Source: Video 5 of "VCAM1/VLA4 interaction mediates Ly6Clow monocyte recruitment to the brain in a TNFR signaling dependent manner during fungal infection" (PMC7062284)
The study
The authors infect mice through the tail vein with the fungus Cryptococcus neoformans, film the surface vessels of the living, anaesthetised brain through an opening in the skull (intravital microscopy), and study the behaviour of monocytes, a type of white blood cell, and which adhesion molecules and signals affect it.

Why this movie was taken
It shows the antibody labelling used to follow monocytes in mice without a fluorescent reporter gene. A wild-type C57BL/6 mouse was imaged 24 h after infection with 20 million C. neoformans. Five minutes before imaging it was injected intravenously with 2 µg of an Alexa Fluor 647 antibody against CX3CR1, a receptor on monocytes. No blocking treatment is mentioned. Single greyscale panel, presumably the antibody channel; the fungus is not stated to be labelled. The caption says the field contains a postcapillary venule, but does not say which vessel it is. 40x water-immersion lens. The printed clock runs from 0 to about 75 s over 16 frames, about 5 s apart. The scale bar length is not stated for this movie.

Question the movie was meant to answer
Does the injected antibody label cells in the brain vessels of an infected mouse, and where are any labelled cells and how do they behave over the recording?

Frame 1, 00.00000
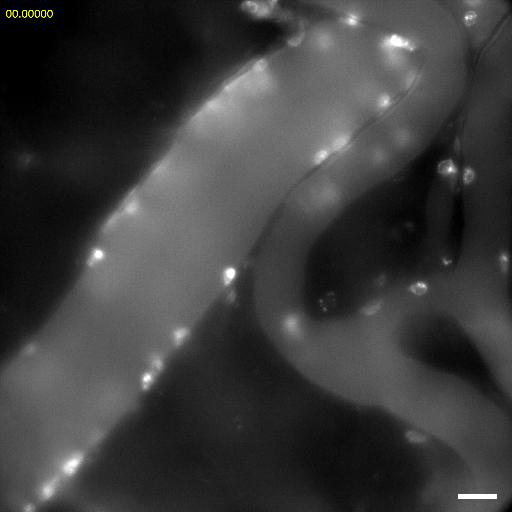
The brain's surface vessels carry blood behind a tight endothelial barrier, and in healthy brain few leukocytes stick to that lining. In other infections and inflammation, activated endothelium displays adhesion molecules, mostly in postcapillary venules, so that monocytes slow, roll, arrest and may crawl or cross. This recording asks whether injected anti-CX3CR1 marks such cells 24 h after *Cryptococcus* enters the blood, and how they behave.

Unbound antibody probably still circulates in the plasma, giving the lumens their diffuse glow, while the surrounding tissue stays dark, so there is no gross leak. Brighter, discrete cells have bound the antibody. Many line both walls of the wide, straight vessel, singly and in short rows, which makes it the likeliest postcapillary venule; hazy spots over the lumen are probably cells on the wall above or below focus. The narrower, curving vessel beside it holds fewer. Several cells near the smaller branches show bright rims, as expected for a surface receptor, and some appear at or just outside the vessel edge, where perivascular macrophages are an alternative.

CX3CR1 also occurs on some NK and T cells, so these are probably, not certainly, monocytes. Their wall position suggests adhesion, but one frame cannot separate arrest from rolling or crawling.

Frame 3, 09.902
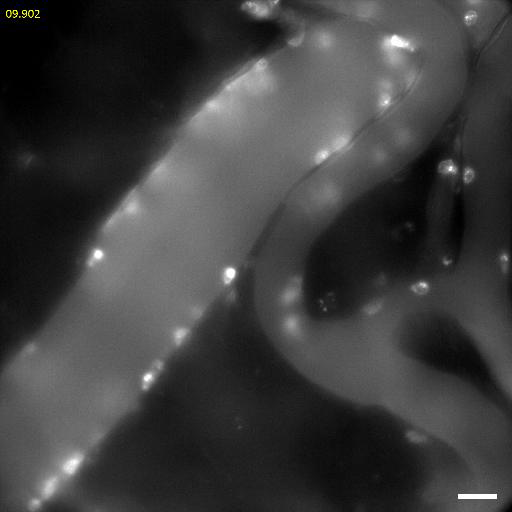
Most labelled cells are holding firm against the endothelium: the brightest ones on both walls of the wide vessel keep their positions for about 10 s while blood presumably flows past. That supports adhesion rather than free circulation, probably through integrins binding endothelial ligands, although blood flow itself cannot be seen.

A minority move. At the upper end, a bright cell on the boundary of the wide vessel travels more than one cell width in 10 s and blurs at each step, as if rolling out of focus. At the lower end of the wall row, two cells creep the same way along the endothelium, the end cell by almost its own width and the next by less, as in slow rolling or crawling. Further along, a hazy cell leaves its neighbours and a similar one appears beyond the next stationary cell, in the same direction. This is probably one cell rolling past on short-lived, selectin-type bonds, but 5 s gaps leave its identity open.

In the curving vessel, a second labelled cell joins one already at the inner bend. They briefly form an elongated, streaked shape, then lie separately, so this may be passing contact or smear from motion during exposure. The vessel edges stay sharp, and no labelled cell visibly crosses.

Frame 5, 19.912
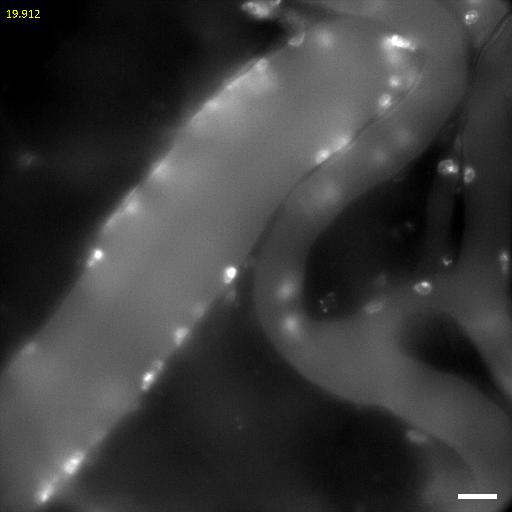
Firm adhesion still dominates: the brightest cells on both walls of the wide vessel have now held their places for about 20 s, so their bonds resist flow far longer than rolling contacts would.

At the lower end of the wall row, the end cell catches up with the middle one. It advances almost a cell width, mostly in the first 5 s, until the two overlap, and then nearly stops; firmer bonds, or contact with the cell already there, may have slowed it. The hazy cell that appeared beyond a stationary neighbour stays put, so its jump ended in arrest. Near the top of the same wall, a hazy cell sharpens beside a stationary neighbour and shifts most of its width. A broad, hazy spot over the wide lumen moves about three cell widths toward the vessel's upper end in the last 5 s, probably a cell rolling on the wall out of focus.

In the curving vessel, both cells at the inner bend remain, which favours retention over passing contact. The upper one becomes more compact, shifts slightly off the wall and creeps about half its width away from the other. A hazy signal over the neighbouring branch peaks at about 15 s and is fading by 20 s, more like a passing cell than a lasting arrest. No labelled cell visibly crosses.

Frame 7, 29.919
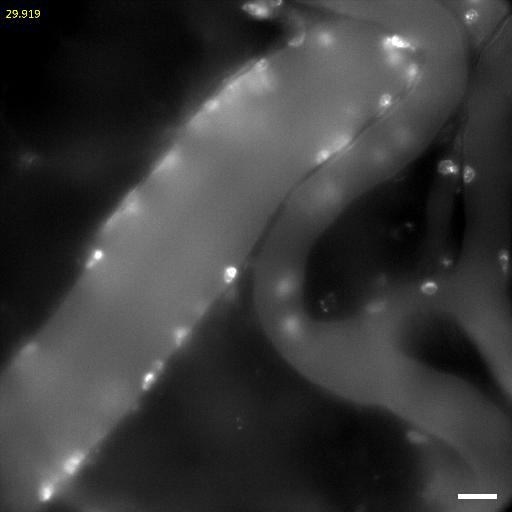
Labelled cells now show a range of attachment strengths: most remain on the wide vessel's walls at about 30 s, the time used to define adherence in another study of surface brain vessels (PMC3118350), while a few travel along the endothelium.

On the wall beside the curving vessel, near the top, one cell leaves its stationary neighbour and covers about one and a half cell widths in 10 s. A hazier cell on the opposite wall moves about one cell width at a fairly steady pace. The out-of-focus cell over the lumen is much faster, covering about five cell widths in the same time. All head toward the upper end of the vessel, so flow probably pushes them that way while short-lived bonds brake them, as in rolling; crawling is possible for the slower two.

In the side branch, a bright-rimmed cell shifts less than half its width along the wall while nearby cells stay put, which makes a static perivascular macrophage less likely. For an assumed 10 µm cell that is about 25 µm/min, above the roughly 12 µm/min reported for patrolling monocytes in microvessels but below the 36 µm/min in arteries (PMC5742122), so fast crawling or slow rolling would both fit. At the inner bend, both cells persist, the upper one still creeping. No labelled cell visibly crosses the wall.

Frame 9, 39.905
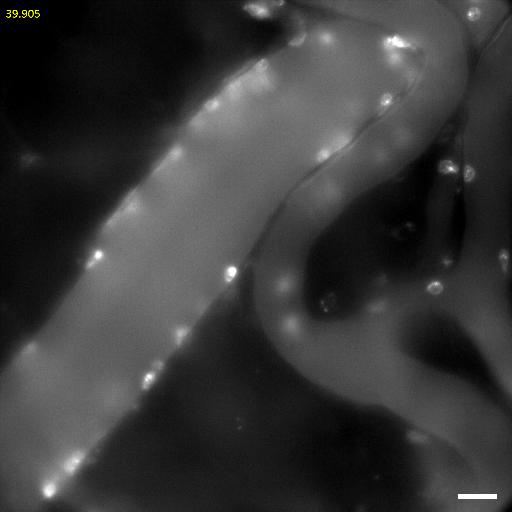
Some labelled cells roll on out of the plane of focus while most of their neighbours stay arrested. The cell that had moved away from its stationary neighbour, on the wall shared with the curving vessel, blurs into a streak at 35 s and then into a haze one cell width further on, over the curving vessel where it overlaps the wide vessel's upper end. The same heading and steady pace suggest one cell rolling at another depth, probably in a continuation of the wide vessel, rather than a cell lost into the flow; nothing shows it crossing the wall.

The hazy cell over the wide lumen advances about three widths in 10 s, slower than before. A second hazy cell enters at the lower end by 35 s and covers about six widths by 40 s. In the curving vessel, a small bright streak lies on the wall only at 35 s, probably a passing cell or fragment.

Slower cells stay attached. On the opposite wall, one advances about half its width and sharpens, so it may be tightening its hold. The bright-rimmed cell in the side branch gains under half its width at a steady pace and looks rounder. The lowest cell of the wall row also creeps slightly upward. The brightest wall cells have now held for about 40 s, consistent with firm adhesion.

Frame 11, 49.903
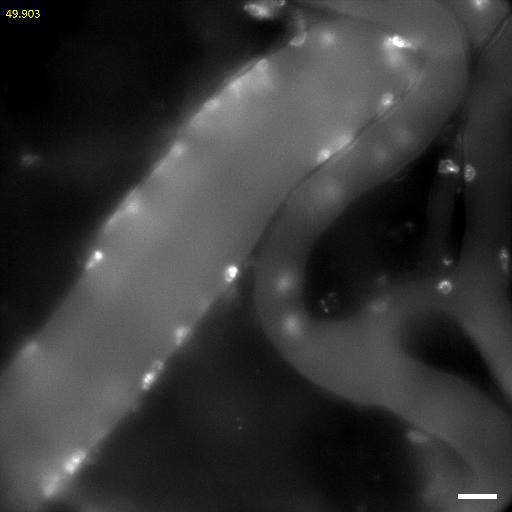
Firm adhesion still holds most labelled cells for about 50 s, but rolling cells change speed and one bright wall cell lets go or leaves focus. The lowest cell of the wall row holds for 5 s, then its compact bright form is lost within the next 5 s. The dim smear left behind is probably the neighbour it had overlapped.

Over the wide lumen, the leading hazy cell slows sharply, to less than half a width in the last 5 s, as if its bonds with the wall lasted longer. The following one covers about eight widths in 10 s. The blurred cell over the curving vessel moves on by nearly two widths. All keep the same heading.

The side-branch cell advances roughly two-thirds of its width in two similar steps, about one and a half times its previous pace, while its close neighbours stay put. For an assumed 10 µm cell this is some 45 µm/min, faster than patrolling monocytes usually crawl in microvessels (PMC5742122), so slow rolling becomes harder to exclude.

In the vessel at the upper corner, another bright-rimmed cell moves most of its width in the first 5 s and is then partly cut off by the field edge. The cell on the opposite wall nearly stops. No labelled cell visibly crosses the wall.

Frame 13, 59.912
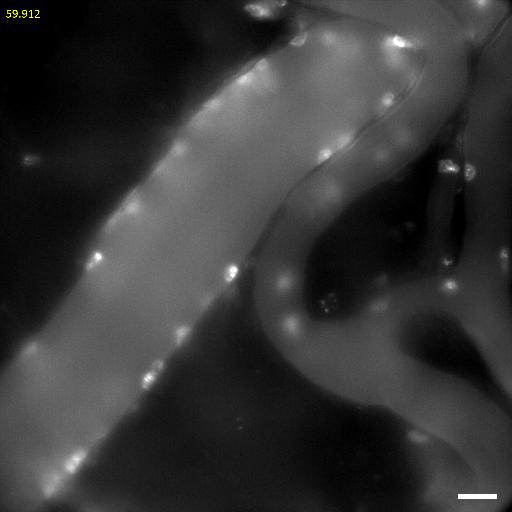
Travel along the endothelium is intermittent, while firm adhesion still holds the brightest cells on both walls of the wide vessel at about 60 s. On the wall opposite the curving vessel, a cell in the upper row moves about half its width toward the vessel's upper end and sharpens, mostly in the last 5 s. The cell lower on that wall, which had nearly stopped, stays almost in place.

The second hazy cell crosses about eleven widths of the wide vessel in 5 s and catches up with the slowed one; by 60 s two hazy spots lie side by side near the upper end. Such uneven speed fits rolling on bonds that form and break, well below the speed expected of free cells in flow. The blurred cell passing over the curving vessel reaches the upper-corner vessel and sharpens, so it has probably stayed within vessels throughout rather than entering tissue.

The side-branch cell gains only about 0.4 of its width and slows, as expected if its grip on the wall varies. The bright-rimmed cell at the field edge is too cut off to judge. The smear at the lower end of the wall row stays in place. At the inner bend, the lower cell has not moved and the upper one has almost stopped creeping, as in a cell settling into firm adhesion. No labelled cell visibly crosses the wall.

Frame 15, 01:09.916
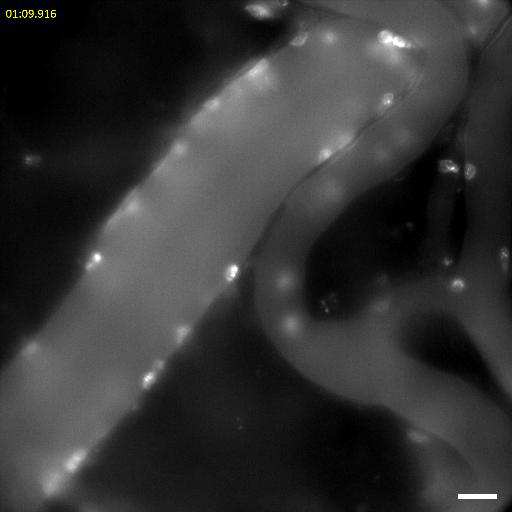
Rolling cells now arrive where others are already arrested, at the upper end of the wide vessel. The two hazy spots merge into one bright blur at about 65 s; 5 s later a sharp, round cell lies against an arrested one, with a second, hazier cell just behind it. If these are the same cells, the leading one travelled about three widths in 10 s, faster in the second half, so whether it has stopped cannot be told yet. In other vessels, adherent leukocytes can help capture passing ones, but here the inflamed endothelium alone could slow them.

On the wall opposite the curving vessel, the moving cell in the upper row advances about one width at a fairly steady pace and closes on its neighbour. These cells all head the way earlier movers did, which supports flow in that direction. The side-branch cell moves about half its width, mostly in the last 5 s, so its grip still varies.

The brightest wall cells have stayed attached for about 70 s, and the inner-bend pair for about 60 s. The blurred cell in the upper-corner vessel advances by less than half its width. No labelled cell visibly crosses the wall.

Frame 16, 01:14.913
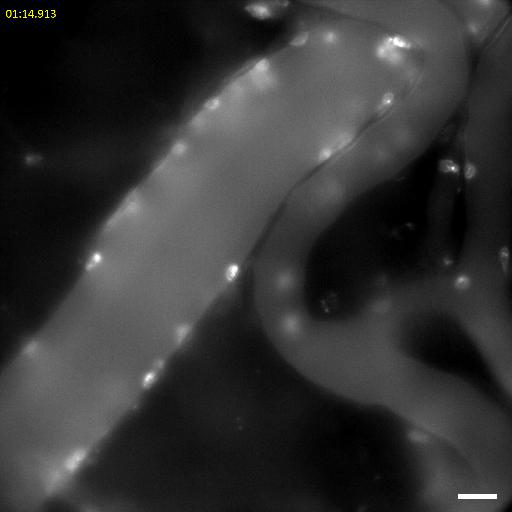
Firm adhesion outlasts the recording, while cells at the upper end of the wide vessel keep exchanging places. The round cell that lay against an arrested neighbour is gone from that spot, and a bright cell now lies about one width away, only half a width from where the hazier follower was. The follower has probably come into focus while the first cell rolled on or is hidden by its neighbours; the first cell shifting back is less likely. The arrested neighbour stays put.

On the opposite wall, the advancing cell can no longer be separated from the neighbour it approached, so it has reached it or moved on. The side-branch cell advances another third of its width. The smear at the lower end of the wall row fades clearly within 5 s while the lumen hardly dims, so loosening or defocus is more likely than bleaching.

Most bright wall cells have held for about 75 s and the inner-bend pair for about 65 s. Over this movie, the antibody marks mostly arrested cells with a mobile minority that crawls or rolls, and none visibly crosses the wall. This is probably monocyte adhesion, but one marker and no uninfected comparison cannot prove cell identity or that infection caused it.

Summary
When endothelium is inflamed, displayed adhesion molecules slow passing monocytes on short-lived bonds, and integrins then hold them firmly or let them crawl. Here, anti-CX3CR1 marked discrete cells against a lumen that probably glowed from unbound antibody. The brightest cells lined both walls of the wide, straight vessel, the likeliest postcapillary venule, and most stayed attached for the full 75 s. A second cell joined one at the curving vessel's inner bend by about 10 s, crept about one width and settled.

A mobile minority moved along the endothelium. At least two out-of-focus cells rolled up the wide vessel at uneven speed, from under half a width to about eleven widths per 5 s. One wall cell travelled about one and a half widths by 30 s, then probably rolled on out of focus, past the overlapping curving vessel, into the upper-corner vessel by 60 s. The lowest cell of the wall row caught up with its neighbour, held, and was lost from view between 45 and 50 s. The side-branch cell moved slowly at first, then faster, covering about three widths in all. Blood flow was not visible, but the rollers' shared heading suggests its direction. No labelled cell visibly crossed the wall.

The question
Partly answered. The antibody labels discrete cells in the brain vessels, as the first frame already shows. Most lie along the wide vessel's walls, with fewer in the curving vessel and smaller branches. Frames at 0, 20, 40, 60 and 75 s show prolonged attachment, and comparing them in the side branch shows slow travel along the wall; the loss of a bright wall cell is clear between 45 and 50 s. The movie cannot prove that these cells are monocytes, that the label is specific, or that infection caused the adhesion, because it has no second marker, isotype control or uninfected mouse. Gaps of 5 s would miss fast rolling, and 75 s is short for watching transmigration.

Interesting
1. The side-branch cell becomes rounder while it speeds up. It may be loosening from crawling into slow rolling. For an assumed 10 µm cell its peak pace, some 45 µm/min, exceeds the roughly 12 µm/min reported for patrolling monocytes in microvessels (PMC5742122). The travel is certain, the mechanism is not. Faster imaging with a flow tracer and integrin (LFA-1, Mac-1 or VLA-4) blockade could separate the two.

2. A bright cell on the wall opposite the curving vessel shifts about a third of its width against the heading of the rollers, mostly after 25 s. Monocytes can crawl against flow (PMC5742122), so this could be active crawling. Tissue drift is too small to explain it, but a change of cell shape could mimic so short a move. Longer tracking with measured flow would test it.

3. Speckled, roughly cell-sized signals persist outside the lumens, one beside the inner bend. They could be perivascular or meningeal macrophages, cells that crossed earlier, small vessels out of plane, or autofluorescence. Their presence is fairly certain, their identity unknown. Imaging before antibody injection, an isotype control, and CD206 and Ly6C co-labelling with a vessel-wall marker would help.

